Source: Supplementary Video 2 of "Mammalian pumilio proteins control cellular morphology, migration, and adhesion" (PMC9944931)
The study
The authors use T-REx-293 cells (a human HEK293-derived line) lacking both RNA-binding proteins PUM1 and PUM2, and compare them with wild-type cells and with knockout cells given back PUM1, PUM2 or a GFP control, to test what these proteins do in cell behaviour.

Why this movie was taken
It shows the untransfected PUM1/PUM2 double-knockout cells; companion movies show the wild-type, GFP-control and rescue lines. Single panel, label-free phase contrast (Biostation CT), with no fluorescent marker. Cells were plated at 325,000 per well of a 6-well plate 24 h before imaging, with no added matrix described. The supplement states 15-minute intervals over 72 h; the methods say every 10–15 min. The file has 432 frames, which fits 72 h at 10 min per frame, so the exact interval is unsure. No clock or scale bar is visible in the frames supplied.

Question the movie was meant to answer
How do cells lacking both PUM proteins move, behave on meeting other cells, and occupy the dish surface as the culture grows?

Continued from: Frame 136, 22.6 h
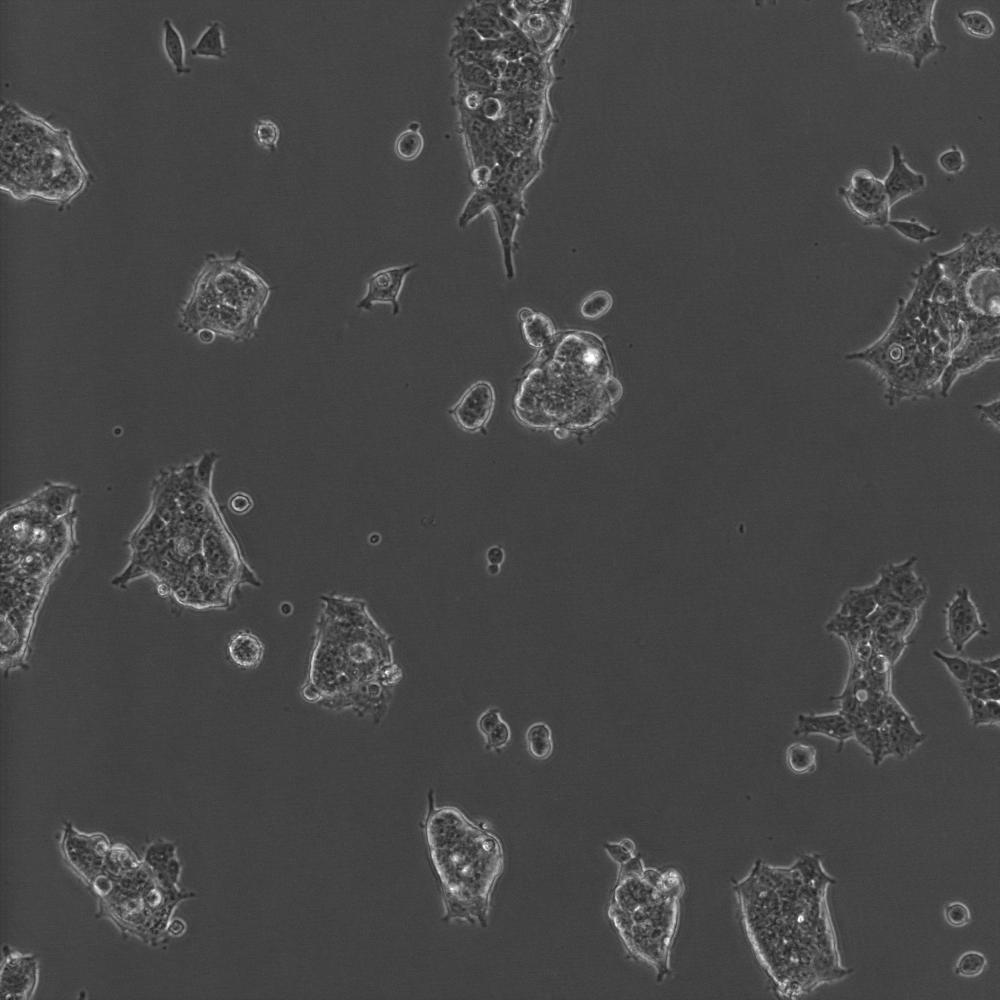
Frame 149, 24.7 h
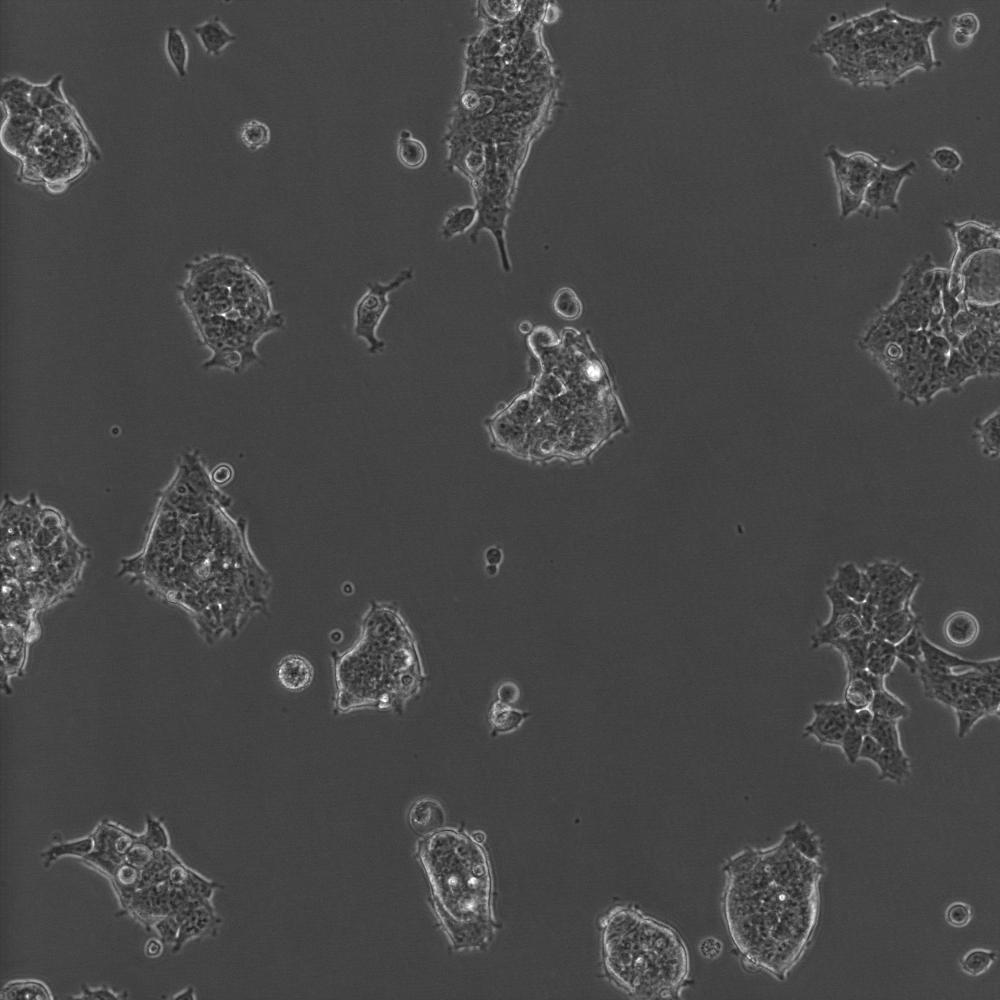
The double-knockout islands are pulling in stragglers and joining neighbours, and some contacts now lead to spreading rather than rounding. A compact cell group reaches the central island by 23.2 h and flattens into its side by 23.7 h. The island regains pointed corners and a concave edge, so its loss of hold was reversible; integrin adhesions probably re-formed while actomyosin tension drew the edge inward. At lower right, the branched sheet and the group beside it reach toward each other and are bridged by about 24.1 h, with both staying flat.

Contraction still acts elsewhere: the lowest central island withdraws its processes into a smooth oval, and the four-cornered sheet rounds its sides.

The upper sheet's second prong proves to be a cell that shortens to an oval, barely touching the tip, so it is unlikely to be pulling the sheet. At upper right, one probable sister stretches between its first neighbours and the large island, then lets go of the first and joins the island by about 24.0 h, so single cells can change partners. The other re-extends points by 23.2 h, rounds by 23.7 h and is pointed again by 24.0 h without dividing, supporting weak attachment. A spread cell beside the new bridge rounds smoothly by 24.1 h, possibly entering mitosis.

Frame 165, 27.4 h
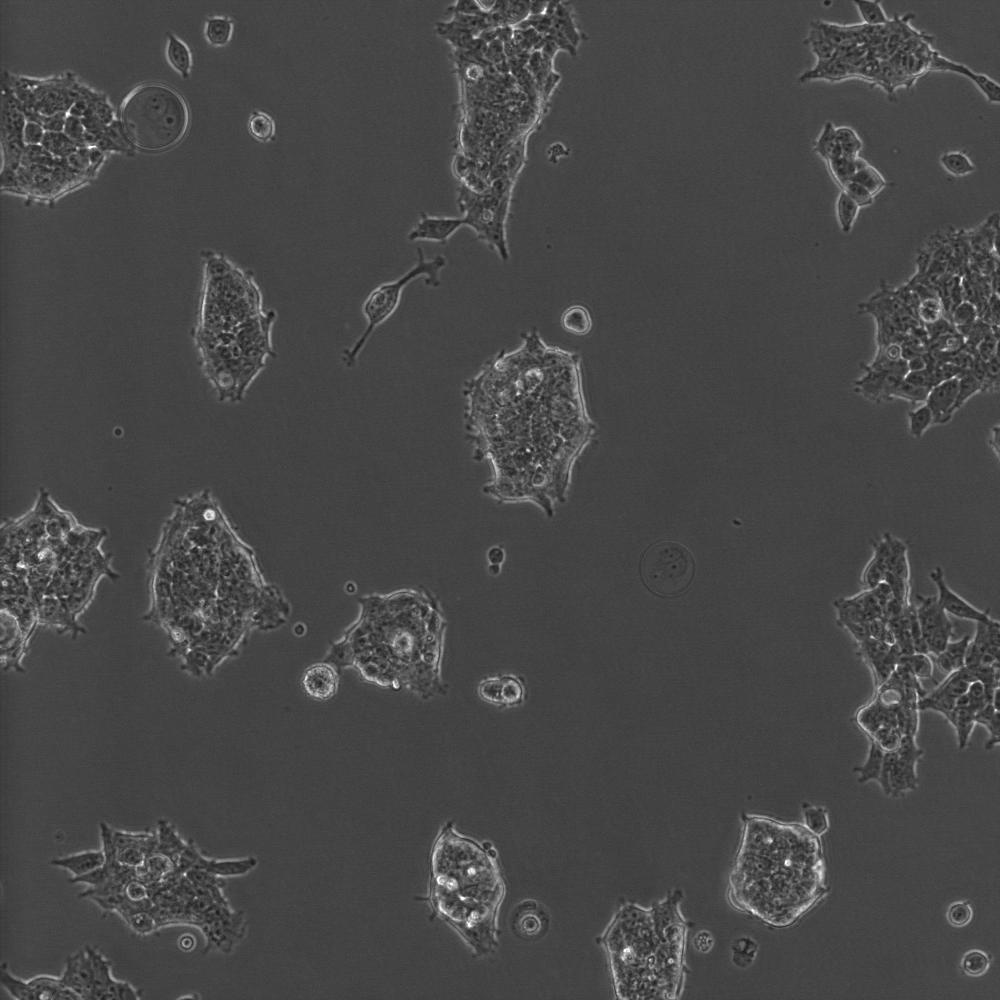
The double-knockout islands absorb attached cells and reshape as whole tissues, alternating between pulling in and spreading. The central island first fills its concave edge by about 25.6 h and takes the rounded lobes at its rim into its outline by 26.6 h. It then widens and grows pointed corners, so contraction gives way to renewed traction within an hour or two. The smaller island below it rounds, then re-extends, and one protrusion reaches a rounded cell by 27.4 h. The upper-left dome flattens until its cell borders show, whereas the lower-right island withdraws its prong and domes up. Actomyosin tension and Rac-driven protrusion probably shift independently in each island.

At the new bridge, contact broadens, but part of the column thickens, so that merger no longer stays wholly flat. The rounded cell beside it, smooth until 24.8 h, is three-lobed at 25.0 h. After about an hour of rounding this is probably tripolar cleavage, though blebbing could look alike. The lobes settle on the island's edge, where one cell is spreading by 26.0 h; the fate of the rest is unclear.

The oval cell beside the upper sheet re-spreads and links to its tip. The spindle cell nearby stretches between both ends, suggesting protrusion outpaces rear release. The remaining probable sister keeps alternating between rounded and pointed without dividing.

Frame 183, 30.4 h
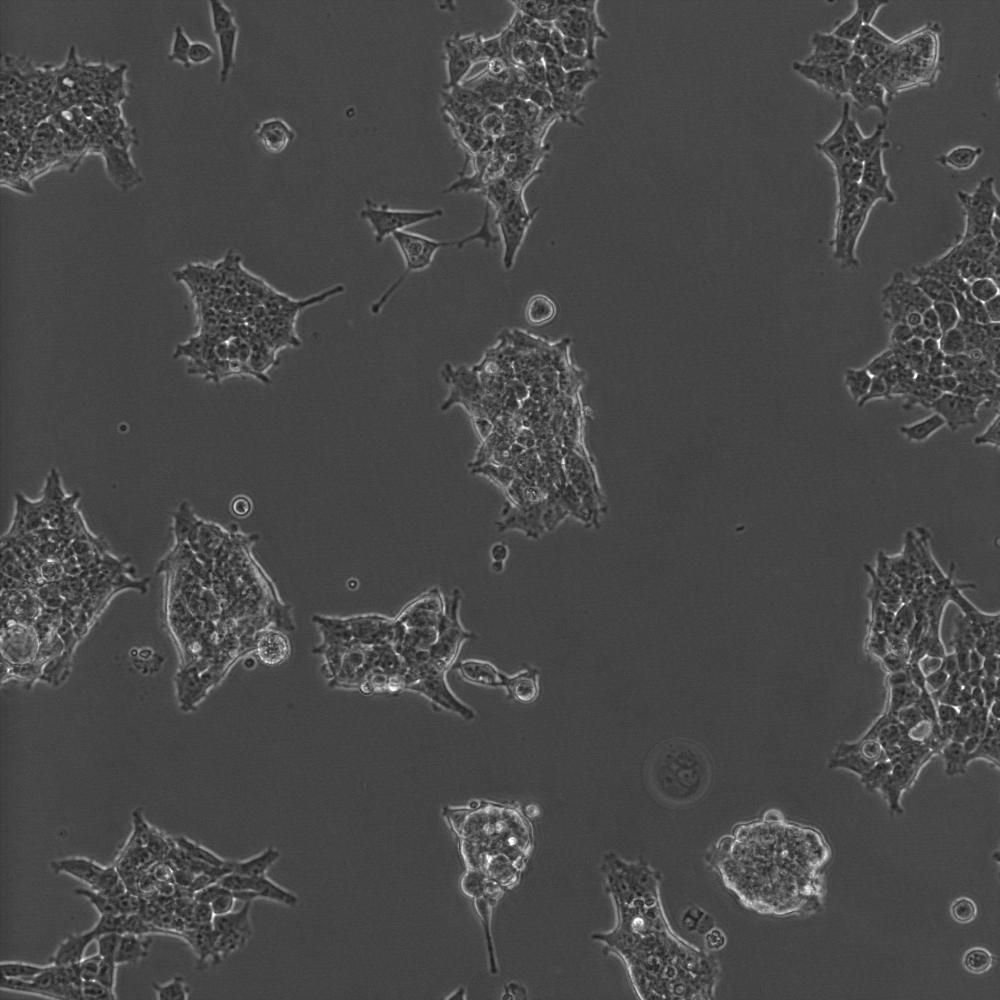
The double-knockout islands are mostly in a spreading phase, which brings new contacts, while a few still contract hard. At upper right, a lobed cluster flattens into a column and by 30.4 h has reached the island above, which retracts its long process and thickens at that side. At lower left, the branched island joins the group below, leaving small bare gaps. The earlier bridge at lower right flattens again and its cell borders sharpen, so its thickening was temporary.

Left of centre, one island becomes star-shaped and sends out a long process from about 27.9 h, probably protrusion anchored by integrins. By contrast, the lower-right dome loses its corners and takes in its attached cell as it rounds into a ball, as actomyosin tension probably outpulls weakening adhesions.

The spindle cell's long process reaches the upper sheet's tip at about 28 h and stays attached, while the oval cell swaps that tip for the spindle cell by 29.8 h.

At upper left, both daughters of the 8.2 h division now divide, one at 28.3 h and the other at 29.0 h after about half an hour of rounding; the pairs re-spread by about 30 h. Their cycle of 20–21 h and brief mitosis suggest that ordinary division works without PUMs.

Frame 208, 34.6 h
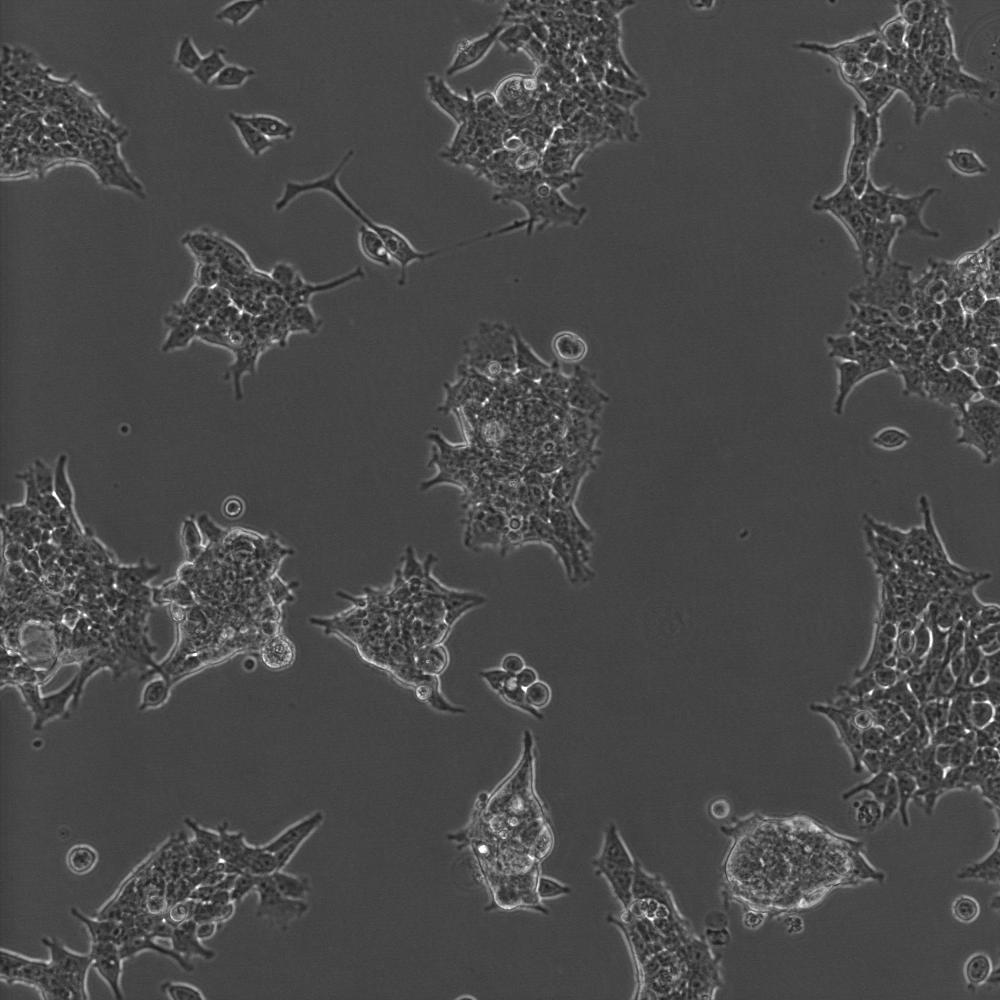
The double-knockout islands are now joining into chains through narrow arms, while reversing between contraction and spreading. At left, the large edge island and its neighbour touch by about 31.7 h and stay linked, yet both keep separate outlines; contact therefore doesn't always trigger fusion. At upper right, the column keeps its neck to the island above and by 34.6 h also meets the large island below. By contrast, the lower-right bridged islands close most of their gap and form one sheet, probably by extending cadherin contacts along their borders.

The lower-central island withdraws its downward tail by 32.4 h and grows an opposite process, stretching into a spindle: its polarity flips, probably as protrusion and rear release switch sides. The lower-right ball regains pointed corners, so its adhesion loss was reversible.

The small group beside the left-central island detaches by 31.7 h, splits, then regroups by 33.2 h. Left of the upper sheet, the small bright body left by the 21.2 h division loosens from about 33 h and is two flattened cells by 33.7 h. No fresh cleavage of a smooth, rounded cell precedes this, so they are probably the original sisters, alive and re-spreading after about 11 h stacked together.

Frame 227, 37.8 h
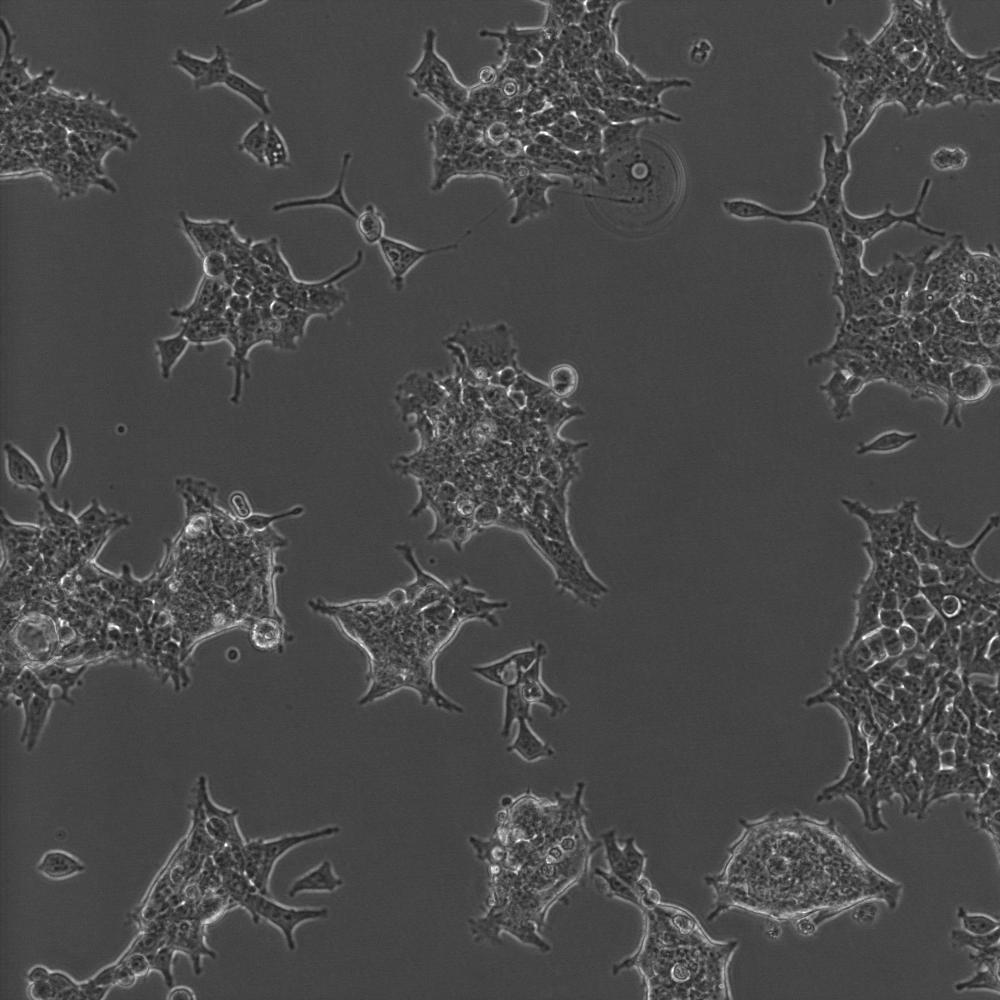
The double-knockout islands now release cells as well as merge. Two elongated cells at the top of the left-edge island pull almost clear of it by 36.8 h, and the lower-left island sheds a flat cell by about 36.1 h that stays separate. Traction at the edge can therefore exceed cell–cell adhesion, although most cells stay joined.

The left-edge island and its neighbour now broadly join, closing most of their gap, so the earlier separation was slow fusion rather than refusal. Junctions probably lengthen along the shared border while the neighbour stays thicker.

Near the centre, a rounded cluster spreads by 35.6 h and touches the lower-central island's process by about 36.1 h. The link thins and breaks by 37.8 h, perhaps leaving the island's leading cell with the cluster. That island then widens, beside a neighbour it reached around 36.8 h.

The left-central island contracts, then re-extends into concave-sided corners, while the upper-right column thins into branching arms. The spindle cell's tail to the upper sheet thins to a faint beaded thread that is still visible at 37.8 h, so it is being drawn out rather than released.

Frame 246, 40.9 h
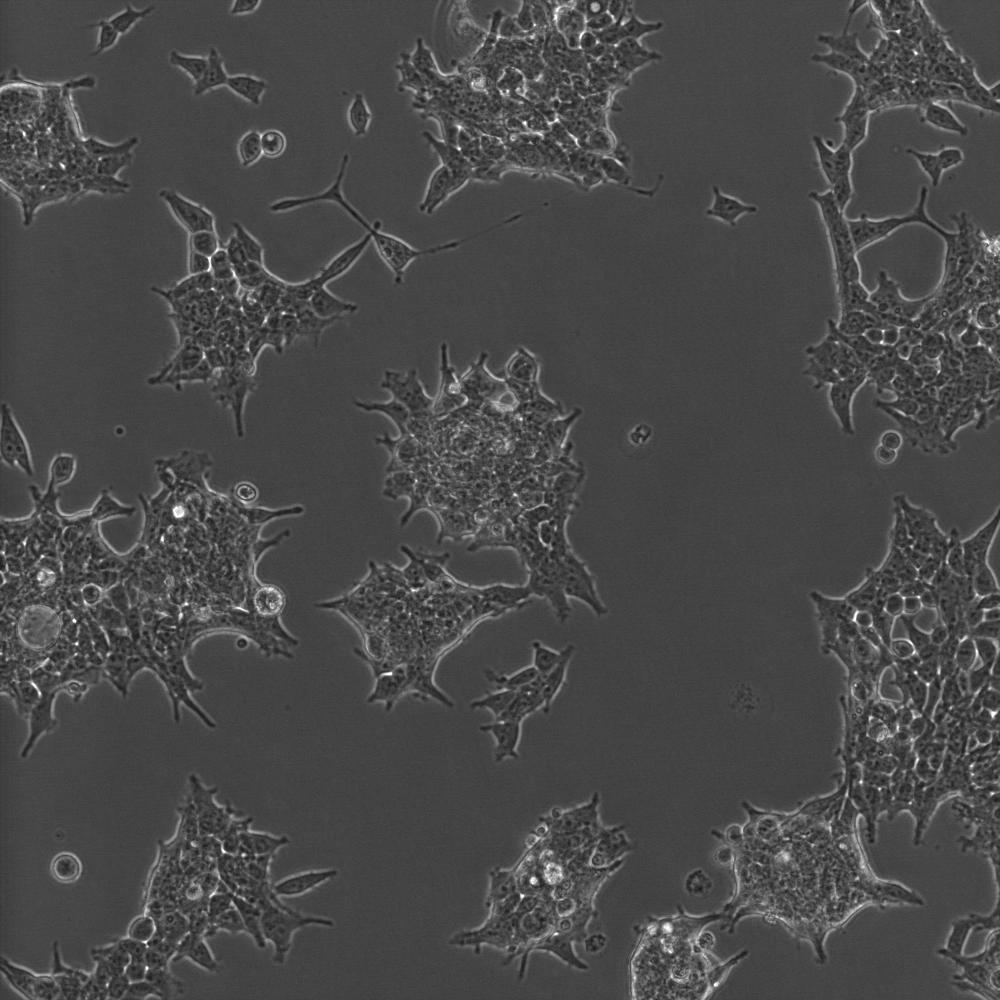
The double-knockout islands are linking into a wider network, because their outstretched corners meet before their main bodies do. The four-cornered island below the central one lengthens its side process, touches the central island's tail by about 40.4 h and stays joined by a narrow arm. The lower-right dome likewise reaches the sheet above by about 39.4 h, and the link broadens as its smooth outline becomes concave between corners. Integrin-anchored protrusion probably makes first contact, then cadherin junctions bear the pull. At upper right, a branch joins the lower island by about 39.9 h, enclosing a bare gap.

Links still fail: the column's side arm releases its tip cell by 38.8 h, and the cells bridging the two lower-central groups part as one group rounds.

A spindle cell under the upper-right island rounds by 39.4 h and is a doublet at 40.9 h, probably dividing. One of the two sisters left of the upper sheet, marked by a bright inclusion, rounds by 40.3 h. At lower left, a lone cell rounds, re-spreads and rounds again without dividing.

The upper spindle cell still trails its beaded thread toward the sheet, so slow rear release limits how far such cells travel alone.

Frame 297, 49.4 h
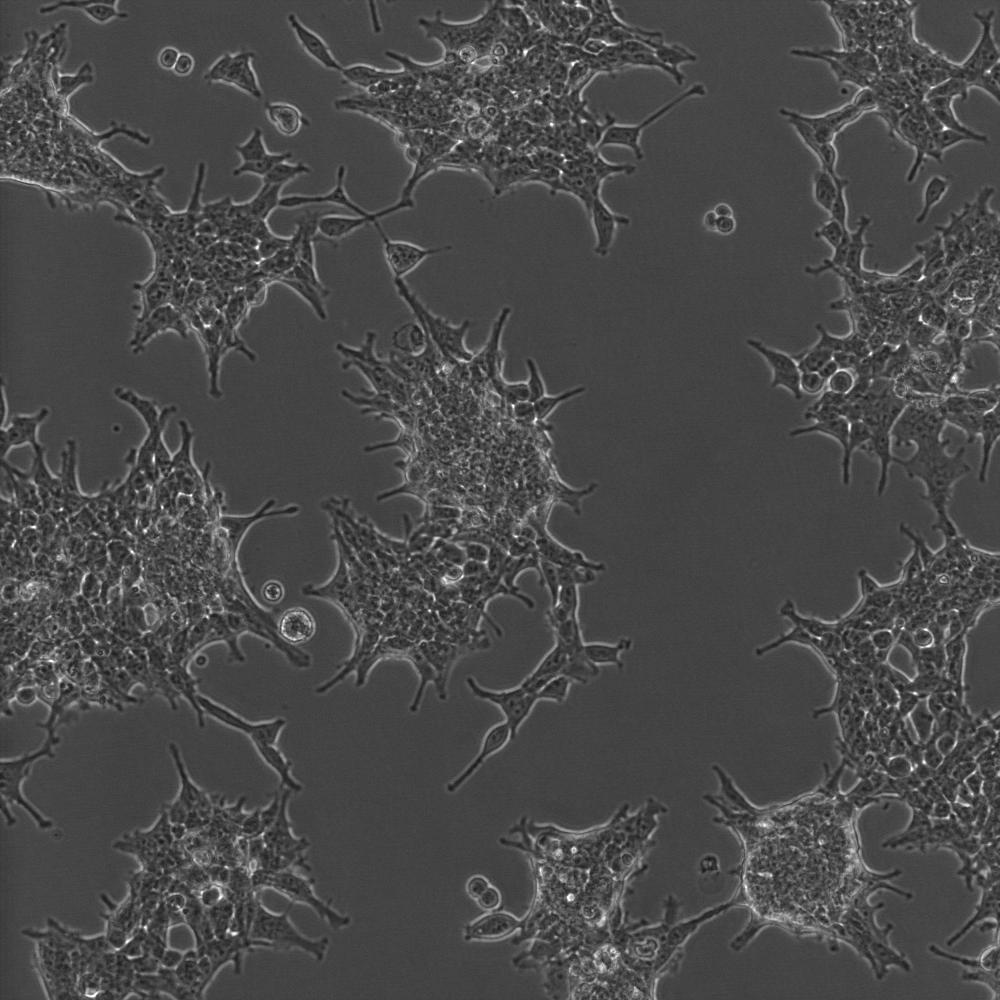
The double-knockout islands are now fusing into larger colonies, mostly while staying spread, as narrow links broaden into continuous sheets. The central island and the four-cornered one below widen their arm from about 42 h and form one mass by 49.4 h, while the small group beneath elongates and joins their tail at about 45 h as a chain. The left-edge island fills the bay between its two parts. Cadherin borders probably lengthen from each first contact; along that island's free side, a smooth arc between anchored corners suggests shared actomyosin tension.

New bridges join the upper-left dome to the left-of-centre island by 42.4 h and the right-hand islands by about 48 h, yet wide bare ground remains. The lower-right dome stays thick despite its links, so contact does not guarantee flattening.

The marked sister left of the upper sheet cleaves at 41.7 h, about 20.5 h after its own birth, matching the earlier cycle. A lone spindle cell at upper right, flat at 48.7 h, rounds by 48.8 h and is three lobes at 49.4 h. That timing fits tripolar mitosis, though blebbing remains possible.

The upper spindle cell's thread to the sheet disappears by about 43.8 h, leaving a shorter tail.

